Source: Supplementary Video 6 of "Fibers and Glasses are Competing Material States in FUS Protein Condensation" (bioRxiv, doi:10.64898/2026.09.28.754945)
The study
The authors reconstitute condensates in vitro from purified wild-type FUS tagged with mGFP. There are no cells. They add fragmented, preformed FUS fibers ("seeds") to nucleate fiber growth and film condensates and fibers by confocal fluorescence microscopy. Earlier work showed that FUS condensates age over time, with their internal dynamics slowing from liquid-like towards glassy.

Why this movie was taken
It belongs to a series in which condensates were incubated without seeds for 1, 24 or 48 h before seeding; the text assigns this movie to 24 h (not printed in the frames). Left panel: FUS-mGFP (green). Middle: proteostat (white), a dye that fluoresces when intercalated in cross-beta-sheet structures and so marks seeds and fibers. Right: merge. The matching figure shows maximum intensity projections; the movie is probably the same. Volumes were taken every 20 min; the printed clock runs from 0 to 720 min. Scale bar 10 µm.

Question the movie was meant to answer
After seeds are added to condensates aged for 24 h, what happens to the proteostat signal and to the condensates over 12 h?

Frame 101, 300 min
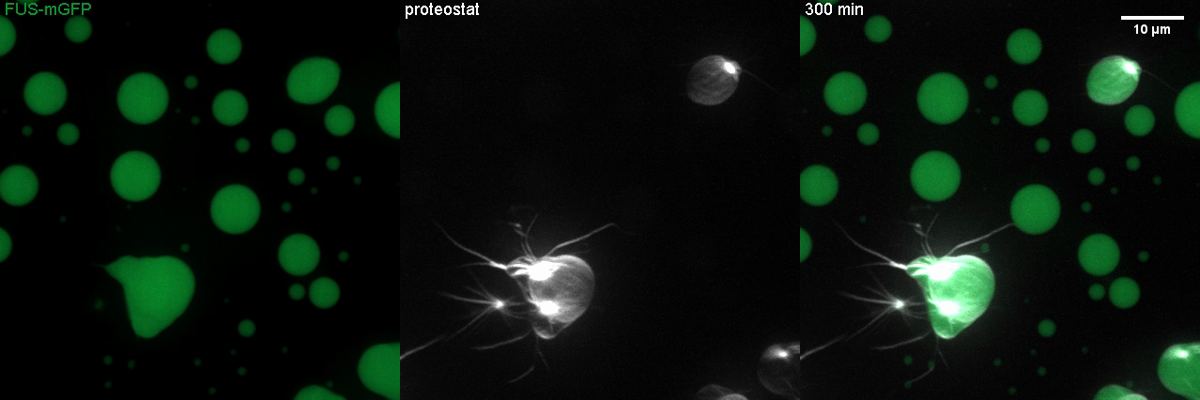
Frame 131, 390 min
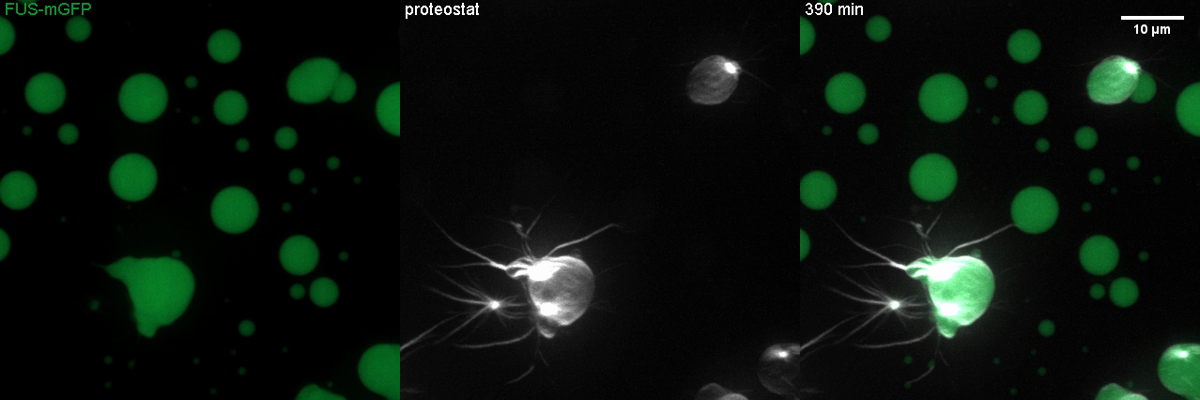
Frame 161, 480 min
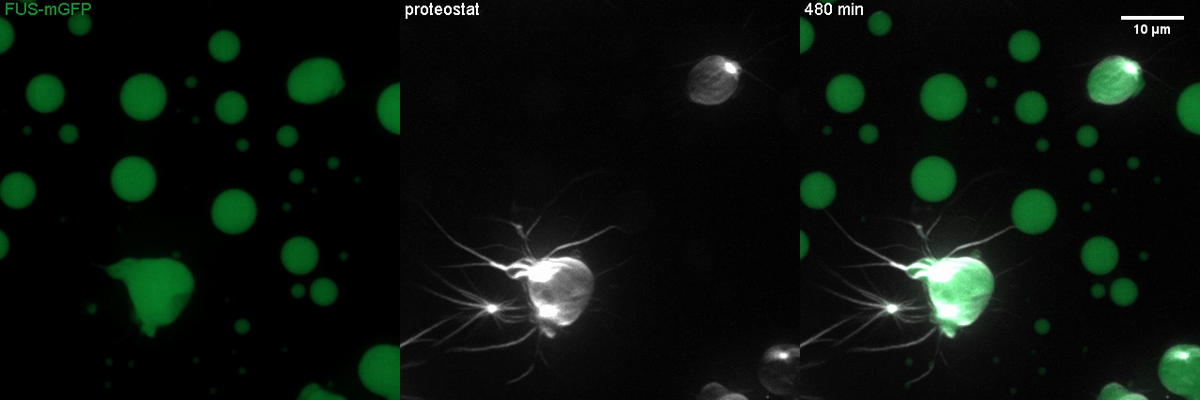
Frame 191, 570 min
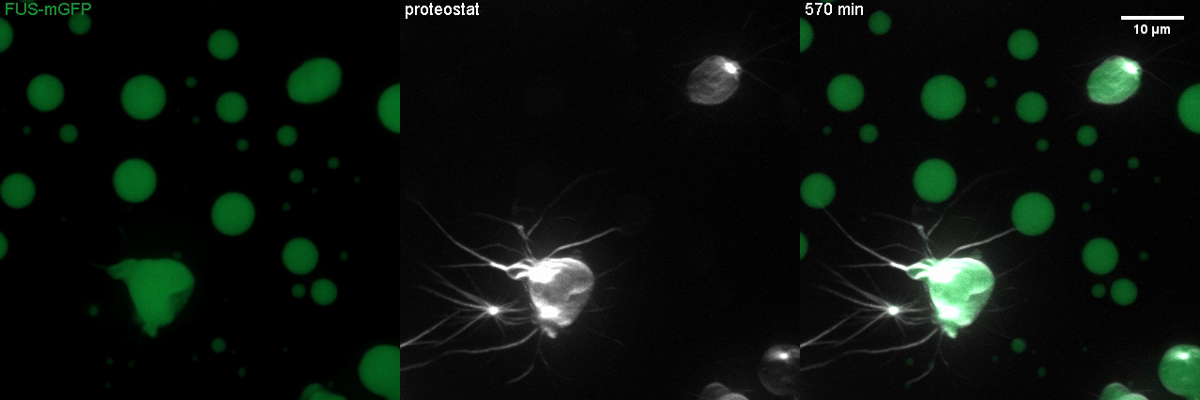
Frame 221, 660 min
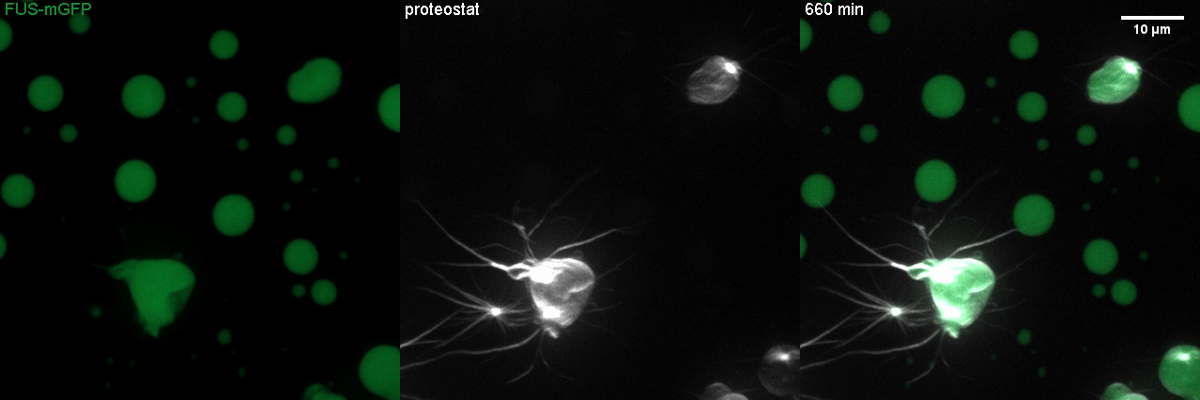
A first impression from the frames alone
The free aster moves away from the seeded body, then reverses around 480 min and moves back. Seen, estimated by eye from the close-ups: from about 225 to 465-480 min the aster core moves smoothly outward by roughly 2 µm. It then moves back by roughly 1 µm by 720 min, while the far edge of the large body hardly moves. The notes do not mention this. Fibers span the gap between the two. Inference: growing fibers first push the aster outward. Once growth slows and FUS starts thinning in the large body (from 450 min), the shared fiber network pulls it back. The system would then switch from pushing to contracting, with the aster acting as a built-in force probe. Drift of a loosely settled aster is the main alternative, but a smooth reversal timed with the FUS thinning makes it less attractive.

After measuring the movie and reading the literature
Free fiber aster keeps pace with shrinking condensate
In one movie, a star-shaped cluster of FUS fibers drifts about 2 µm away from a fiber-coated condensate, stalls, then moves back about 1 µm while keeping a nearly constant distance from the condensate's retreating near face; whether fibers join the two was not tested.

One FUS fiber aster, in one movie, moves away from a seeded, fiber-coated condensate and later comes back. The first reader proposed that growing fibers push it and a shared network then pulls it. What matters most for that idea could not be tested: whether the bridges connect in depth, and whether they carry force. The only other aster tracked, in the 1 h movie, does not repeat the pattern (0 of 1).

The motion is real. The core moves 2.3 µm outward from 225 to about 480 min, stalls until 540 min, and returns 1.0 µm by 720 min. A seed core elsewhere stays still, so this is not stage drift. The reversal is along one image axis; the aster keeps sliding along the other.

The body is not a fixed reference, as the reader assumed. Its near face retreats throughout. The gap from aster core to that face opens from 2.6 to 6.8 µm by 480 min and then holds at 6.6 to 6.9 µm while both move. The aster therefore keeps pace with the face more than it approaches it, although it comes 0.45 to 0.7 µm closer to the seed cores inside.

The best reading is passive transport: the body loses volume and buckles, and its near face carries the aster. Strain inside the body turns contractile after about 435 min, the aster's fibers move nearly as one piece during the return, and displacements on both sides point into the body. Several measurements fit less well. The far side caves in fastest while the aster stalls and has almost stopped when the aster returns fastest. The aster moves about twice as fast as the body's average. Nearby unseeded condensates also shift, so a local flow may contribute. A constant gap does not tell which object moves the other. I put co-transport at 0.55.

Two parts of the original interpretation are not supported. Green signal in the body declines from about 270 min, in step with unseeded condensates, so thinning at 450 min is no trigger. The bridges are not seen to tighten, so the aster is not yet a force probe. The outward phase may be growth or settling, and a little over half of the gap opening is the body's own retreat.

The preprint reports shells, shrinkage and collapse of condensates and fibers and shows this aster only as an end point. Collapsing solid FUS shells are known. What remains is one track that suggests collapse can reach a neighbour; raw volumes, more asters and bridge cutting would decide it.

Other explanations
1) Stage drift: excluded by the still seed core and distant condensates. <0.02.
2) Active pull by shortening or tightening bridges (the reader's push-to-pull switch). FOR: reversal is real, fibers span the gap, gap falls by 0.28 µm from 540 to 720 min. AGAINST: most of the return happens at constant gap and fiber bow is unchanged. The proposed trigger fails: GFP in the body falls 131 to 106 and in unseeded condensates 111 to 88 over 210-690 min, together, from about 270 min. Tension in an already straight bridge is not excluded. 0.2.
3) Local flow or diffusiophoresis moves everything nearby. FOR: an unseeded neighbour at (135,175) shifted about -2.3 px at 345-360 min and drifted back +2.4 px from 480 to 720; (298,254) moved +1.1 px and (229,107) +1.7 px; the paper proposes diffusiophoresis for condensates. AGAINST: would not obviously hold the gap constant. 0.2 alone.
4) Pushed from the left by long fibers that overlap the aster's own. Their position at the image edge stays within about 2 px after 510 min; this is weak evidence against, and it would also fit a constant gap if aster and face were pushed together. 0.15.
5) Settling or tilt of a loosely landed aster. FOR: the aster is dim at 210-225 min and its outward motion decays. Outward phase 0.4; return 0.05.
Probabilities overlap because causes can act together.

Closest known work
Nearest opened: the source preprint itself reports collapse of fiber-coated condensates and of fibers. Left as new: one track of a neighbouring aster keeping a near-constant gap to such a body.
Nearest independent paper opened: PMC11288893: aged FUS droplets carry a solid crust that collapses on microaspiration. Same: rigid FUS shell over softer interior. Differs: suction as the cause, no neighbour coupled.
PMC10367440 (opened at force passages): microtubule asters and condensates; no comparable motion in the passages read.
Abstract only: PMC11892344 (drying nanosheet-coated drops shrink, then buckle); PMC10539382 (oil droplets and fibrillar networks deform each other); PMC5974351 (nanofibril networks deform droplets through wetting).
No paper seen in 7 searches tracks an amyloid aster beside a shrinking condensate; that is a limited search.

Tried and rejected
Stage drift (rejected). FUS thinning at 450 min as trigger (rejected, same decline in unseeded condensates). Straightening or bowing of bridges as a force readout (no change). Far-side collapse as the direct timer of the return (poor match: mostly over before the fastest return). Repeat in Video 5 (negative). Centroid tracking of the saturated lower core jumped between maxima, so template matching was used. Template tracks of lower-left fibers slide along the fiber and were not used. Aster divergence at 255 min (n=8) unreliable. First script failed on a missing module. Free clusters in Video 3 not tracked: call limit.

